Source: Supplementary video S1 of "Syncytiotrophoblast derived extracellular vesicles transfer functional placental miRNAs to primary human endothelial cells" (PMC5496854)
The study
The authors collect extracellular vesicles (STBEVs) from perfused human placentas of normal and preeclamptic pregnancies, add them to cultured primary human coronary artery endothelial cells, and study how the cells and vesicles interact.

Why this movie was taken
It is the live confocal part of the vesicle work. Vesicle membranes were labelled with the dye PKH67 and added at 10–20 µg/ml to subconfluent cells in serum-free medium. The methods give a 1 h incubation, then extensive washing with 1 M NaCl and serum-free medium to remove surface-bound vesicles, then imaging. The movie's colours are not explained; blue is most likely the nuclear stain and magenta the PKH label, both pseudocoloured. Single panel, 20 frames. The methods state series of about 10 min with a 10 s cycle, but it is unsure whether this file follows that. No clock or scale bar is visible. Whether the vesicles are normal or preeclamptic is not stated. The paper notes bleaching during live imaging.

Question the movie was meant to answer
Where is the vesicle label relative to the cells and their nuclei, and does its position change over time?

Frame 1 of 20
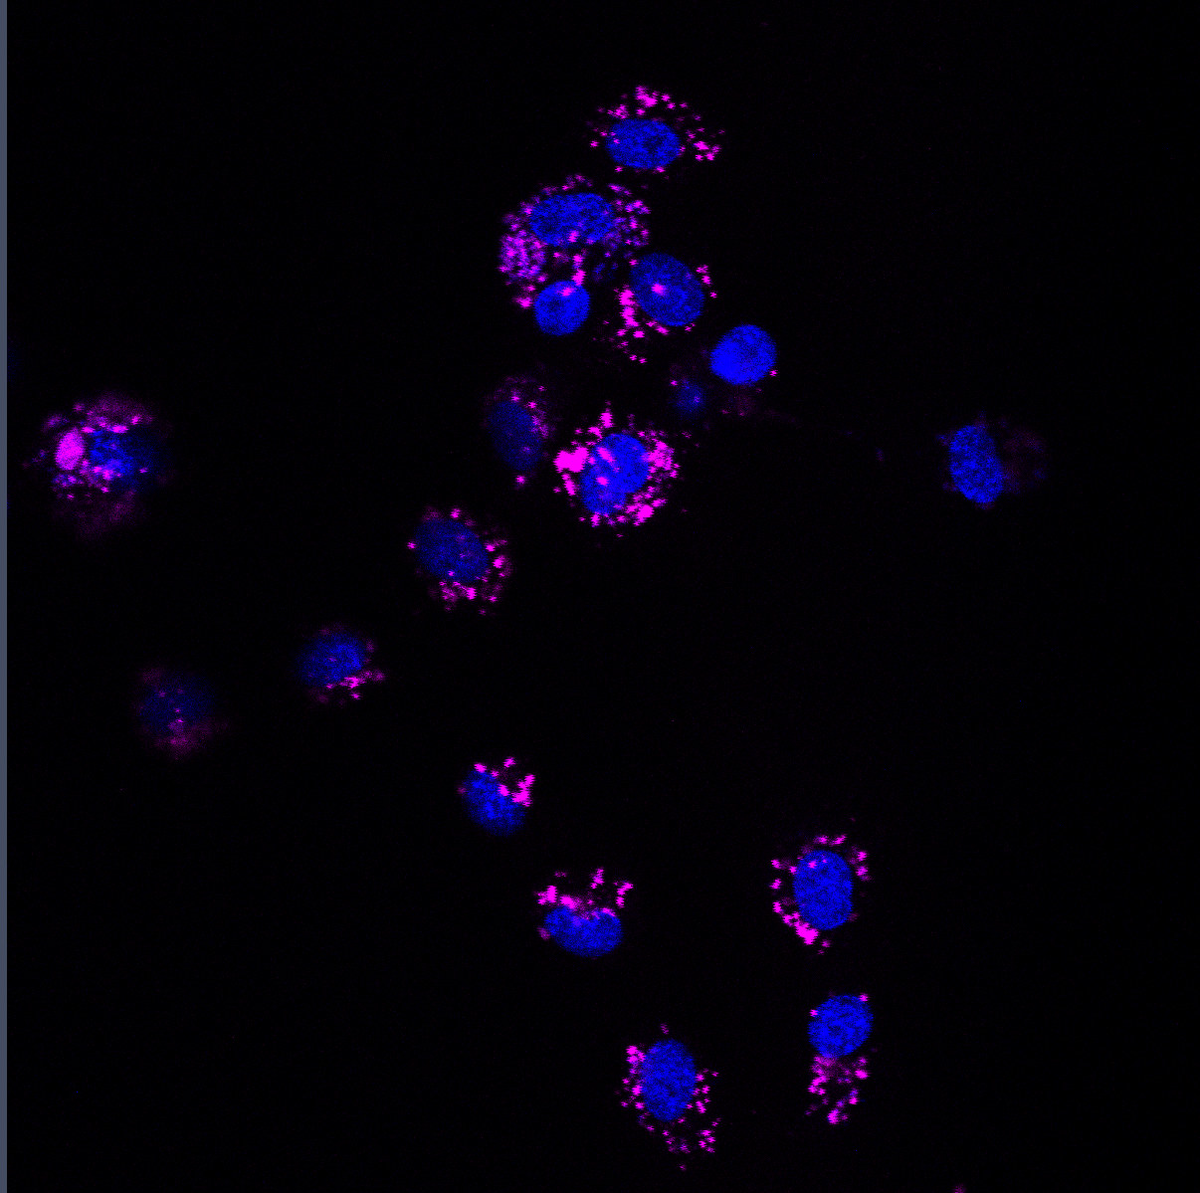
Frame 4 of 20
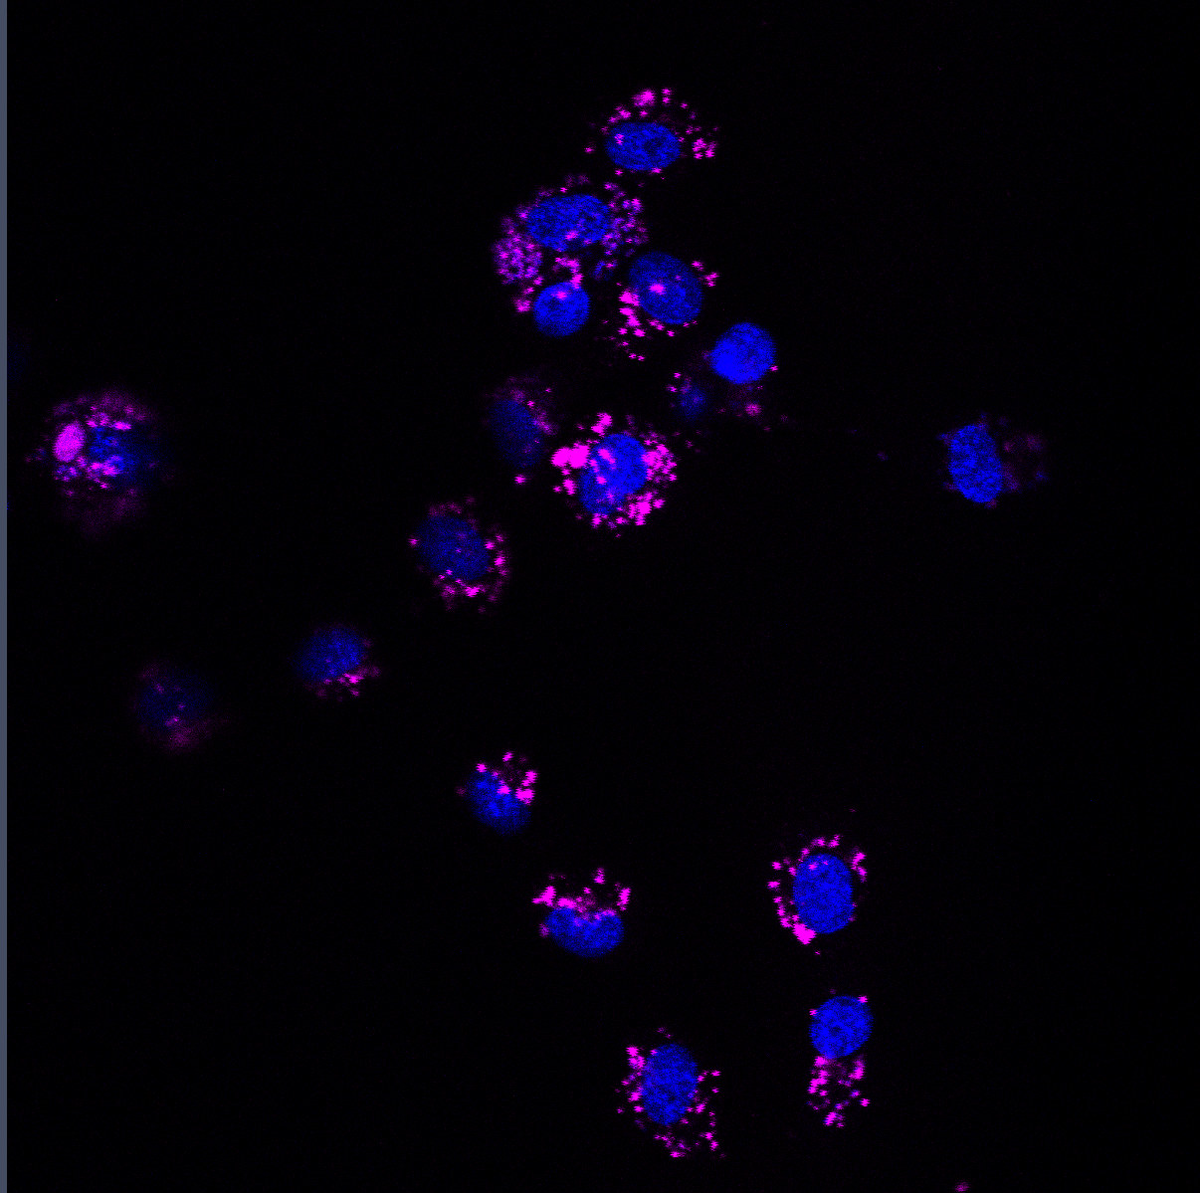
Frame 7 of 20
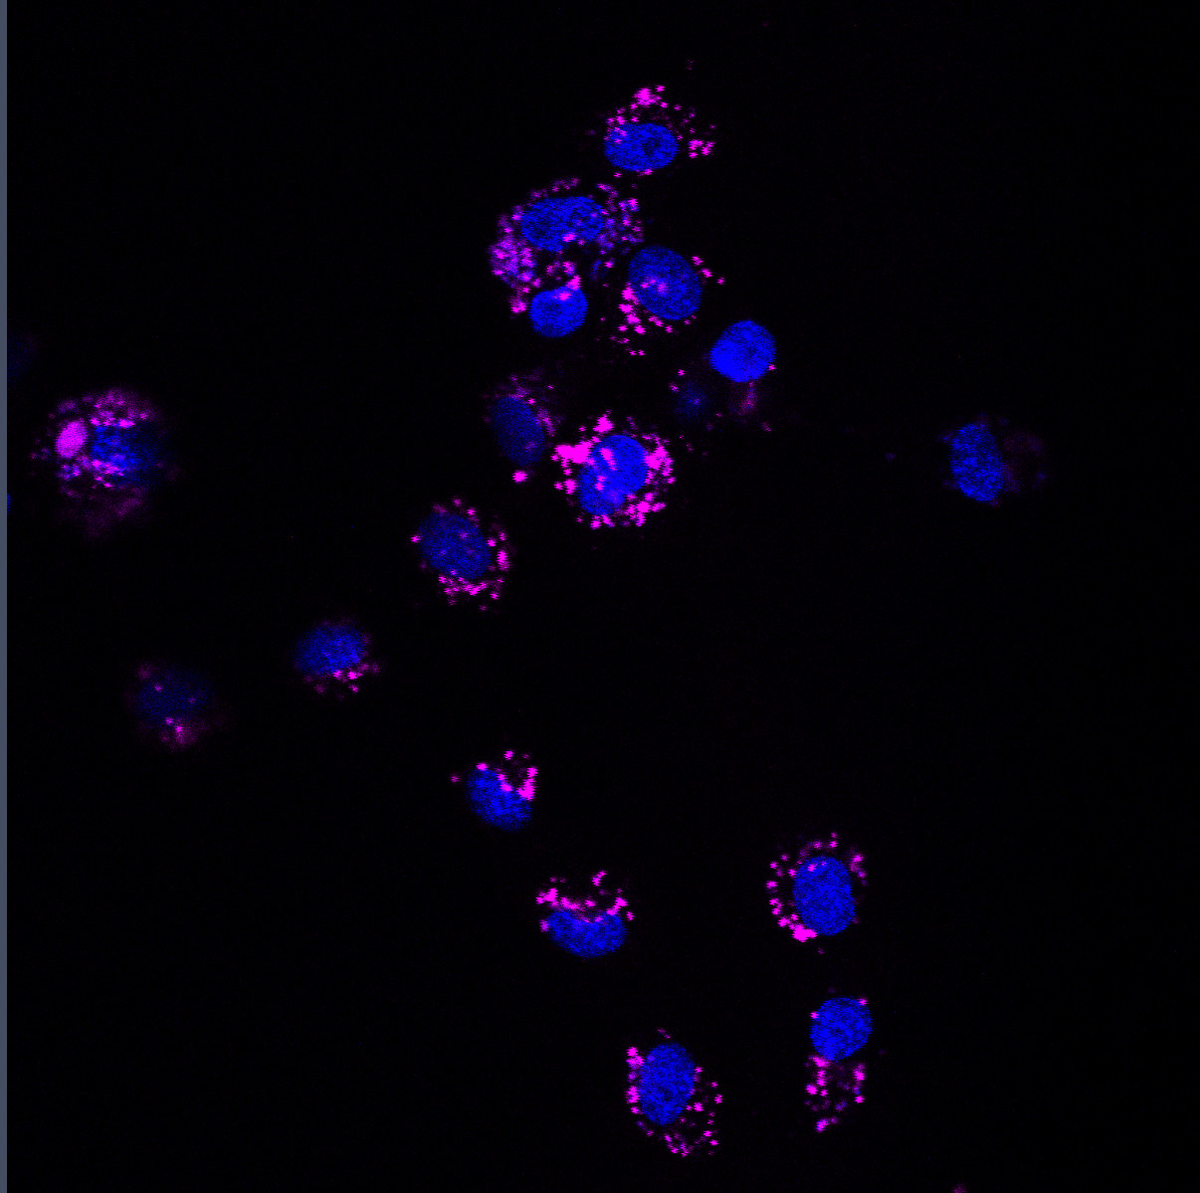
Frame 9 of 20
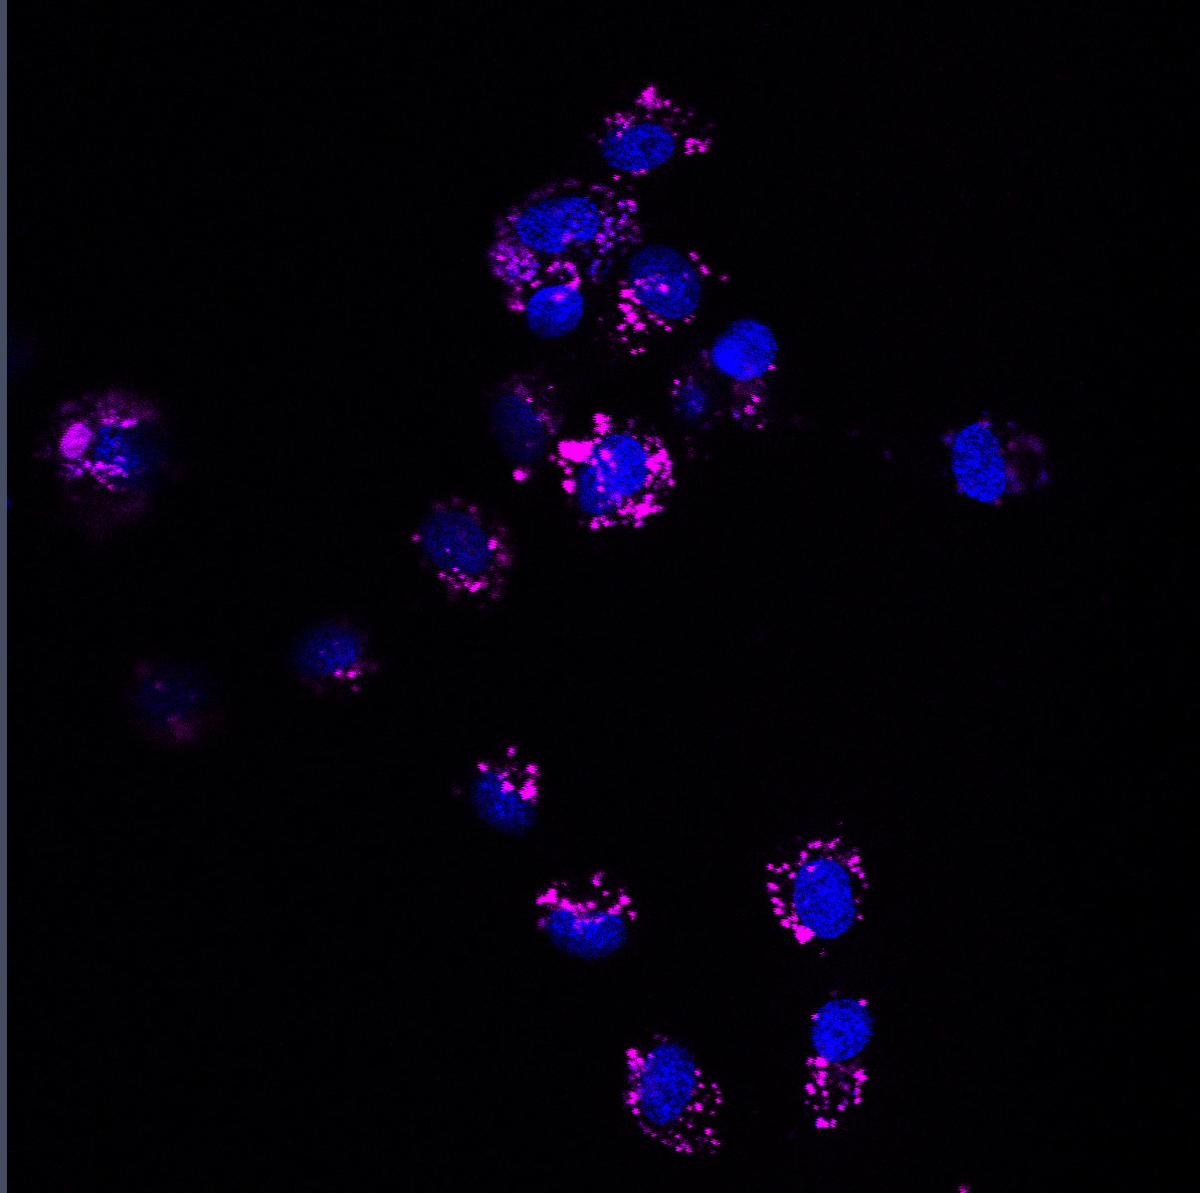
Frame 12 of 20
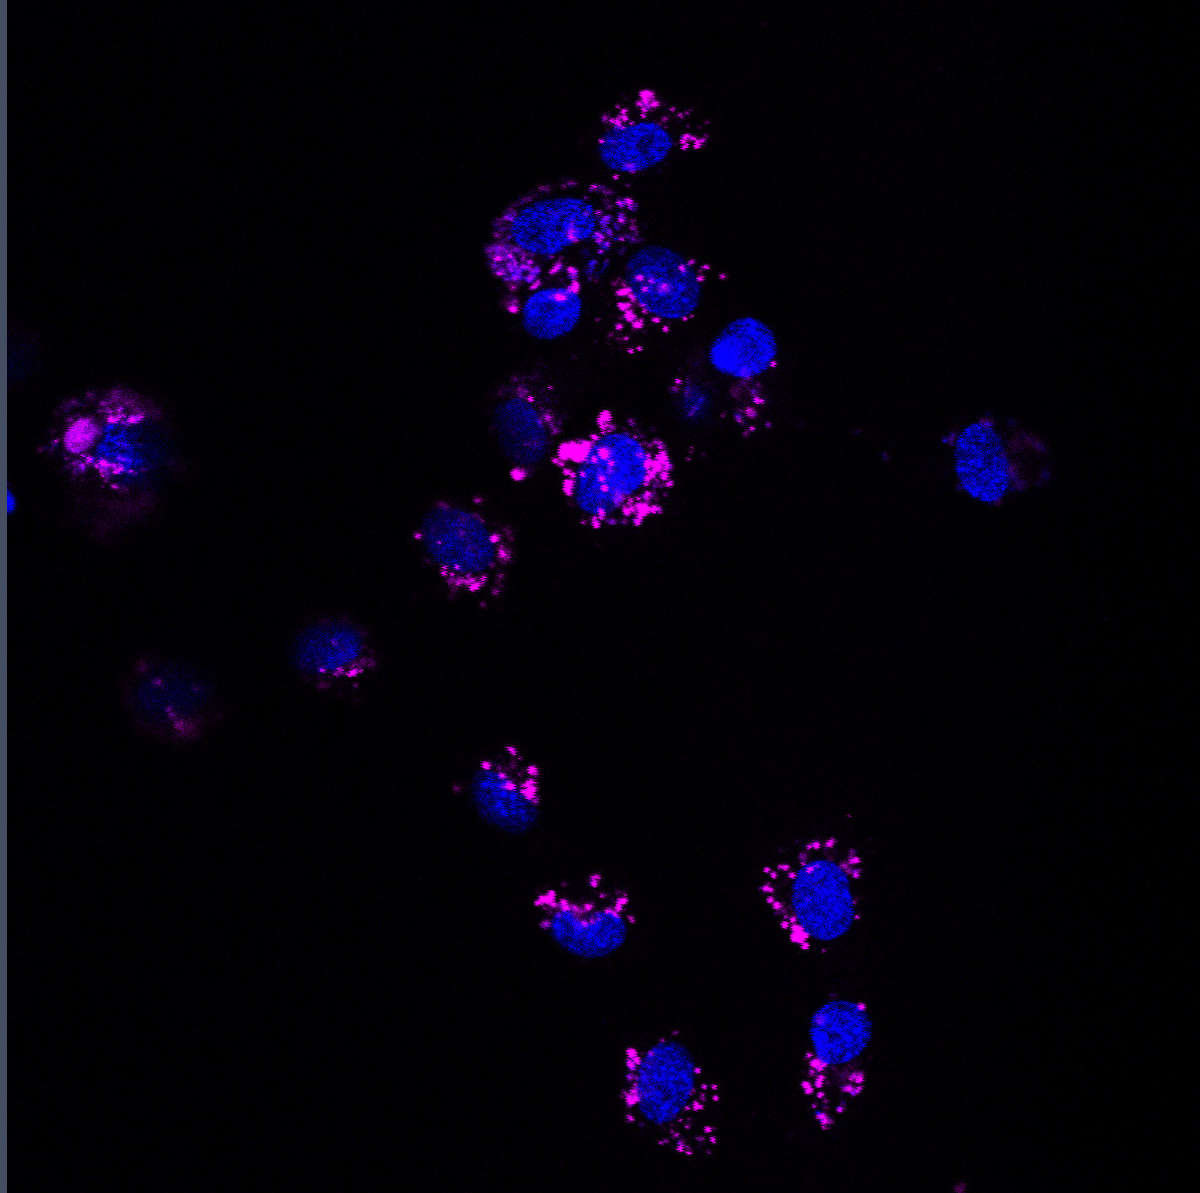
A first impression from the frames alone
Only some cells have PKH67 compartments that also carry nuclear-stain signal. Frames: the compartments beside the large upper-group nucleus and the big body in the isolated cell show both channels throughout, while equally bright or brighter puncta in the heavily loaded cell show almost only PKH67. Bleed-through should scale with PKH67 brightness in every cell, so it explains this poorly. Established knowledge: weakly basic DNA dyes can be trapped in acidic compartments, and extracellular vesicle preparations can carry DNA. Inference: these cells may differ in lysosomal acidity, in trafficked DNA cargo, in autofluorescent lipofuscin, or in viability. Display saturation could hide a weak second signal in the brightest puncta.

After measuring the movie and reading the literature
Some vesicle-loaded cells show extra blue signal
In 2 of 17 cells measured in one movie, many spots holding the placental-vesicle dye also give nuclear-channel (blue) light that the dye's own brightness does not explain; what that light is remains untested.

What cannot be tested comes first. There is no unstained, vesicle-free or single-dye confocal control, no lysosome marker and no second movie. The cause of the signal is therefore inferred.

Endothelial cells that had taken up PKH67-labelled placental vesicles are shown with vesicle dye in magenta and nuclei in blue. Magenta itself contains blue, so the useful quantity is blue minus red, readable only where blue is not saturated.

Measured this way, 2 of 17 cells stand out. At matched, clip-safe dye brightness away from nuclei, the large upper cell has median excess blue of 46 and the isolated cell 33, against 13 in the heavily loaded cell; the order over the heavy cell holds in every frame. It also holds more than 20 pixels from nuclei (50, 29 and 11). A neighbour below the large cell reads high only where it borders that cell, so a third positive is possible. In the large cell the excess is 44 on puncta and 9 beside them at equal distance from the nucleus. The isolated cell's large body exceeds its outer rim in 20 of 20 frames.

Several results narrow this. Shifting the puncta mask at random supported exact spot location in the large cell in 20 of 20 frames with one region, but only 8 of 20 with a stricter one. The four low-signal cells tested also carry a weak blue signal on their puncta, so the difference is of degree. Two thirds of the heavy cell's puncta are saturated and cannot be judged, and its readable spots overlap the large cell's.

Bleed-through predicts one ratio for all cells and is rejected as the main cause, though it may supply the weak signal elsewhere. Persistent blue with little PKH beside the large nucleus favours the cell's own compartments, holding autofluorescent material or nuclear dye, which vesicles then join. DNA from vesicles or debris stays possible: the isolated cell is second in vesicle load, and load shows no clear relation to blue across 15 cells (rho 0.32, p 0.25).

The paper does not report this. Its Figure 3 has some orange-tinged puncta, judged by eye; its electron micrographs show vesicles in endosomes but no fluorescence. The nearest opened paper shows placental vesicles carrying DNA and partly reaching endothelial lysosomes. What is left is a two-cell observation, mainly a caution for two-colour uptake imaging. Unstained, vesicle-free cells with a linear display would test the leading explanation.

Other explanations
(1) DNA carried by vesicles or engulfed placental/apoptotic debris, about 22%. For: placental vesicles carry DNA and partly co-localise with endothelial lysosomes; the large bodies look like engulfed or overlying material; the isolated cell is also the second most PKH-loaded (295, heavy 342). Against: the most loaded cell is low, and the large cell's load (120) is ordinary. Across 15 cells load against N is rho = 0.32, p = 0.25; without the two positives rho = 0.20, p = 0.52. That shows no clear dependence, but is too small to exclude one. 
(2) Stressed, dying or overlying cells, about 12%. For: odd bodies, different focus of the isolated cell. Against: both keep a nucleus of textured appearance throughout; no viability dye. 
(3) PKH67 bleed-through, about 5% as the main cause. It may supply the weak signal on puncta in the other cells (N about 4-15). Against as main cause: unequal N at equal PKH. 
(4) Out-of-focus nuclear light or compression, about 6%. The 8 of 20 shift result in the large cell keeps this open in part; the ring test and the N of 50 at more than 20 px go against it. It does contribute in the isolated cell (off-puncta N 20.6), but not to its body (rim 10.3). 
(5) Clipping hides blue in the heavy cell's brightest puncta, so their ratio is unknown; it does not explain the clip-safe difference.

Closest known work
Nearest opened: PMC5707355 (passages): placental vesicles carry mitochondrial and nuclear DNA and partly co-localise with endothelial lysosomes. Same vesicle type and cell class; differs in using LysoTracker and CellTracker, with no report, in the passages read, of nuclear-stain signal in the compartments. Left as new: only that 2 of 17 cells here show stronger nuclear-channel signal in PKH compartments. 
PMC10067636 (passages): lysosomal autofluorescence in a minority of endothelial cells; mouse brain, rhodamine channel. 
PMC7674423 (passages): Hoechst fluorescence against protonation, DNA and membranes; bacteria and liposomes. 
PMC12866493 (passages): EV-DNA in recipient HeLa cells, limited overlap with CD63 vesicles; fixed cells. 
PMC11468280 (searched): nothing returned on cytoplasmic Hoechst puncta. 
Abstracts only: PMC6756094 (weak base trapped in acidic vesicles), PMC5699187 (PKH67 confounds).

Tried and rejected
Unclipped spot peaks discard the brightest and bluest spots; replaced by clip-safe pixels. My first shift control (20 of 20) did not hold with a stricter region (8 of 20), so it is no longer used as proof for the large cell. My argument that heavier-loaded cells are less blue was too broad: it holds for the heavy cell only, since the isolated cell is second in load. Fading of the body's PKH at steady N is weak evidence against bleed-through, because focus and clipping change. Ring contrasts in dim515, c450 and c340 are negative from nuclear haze. Repeated frames excluded (all frame differences above 2.5 grey levels).

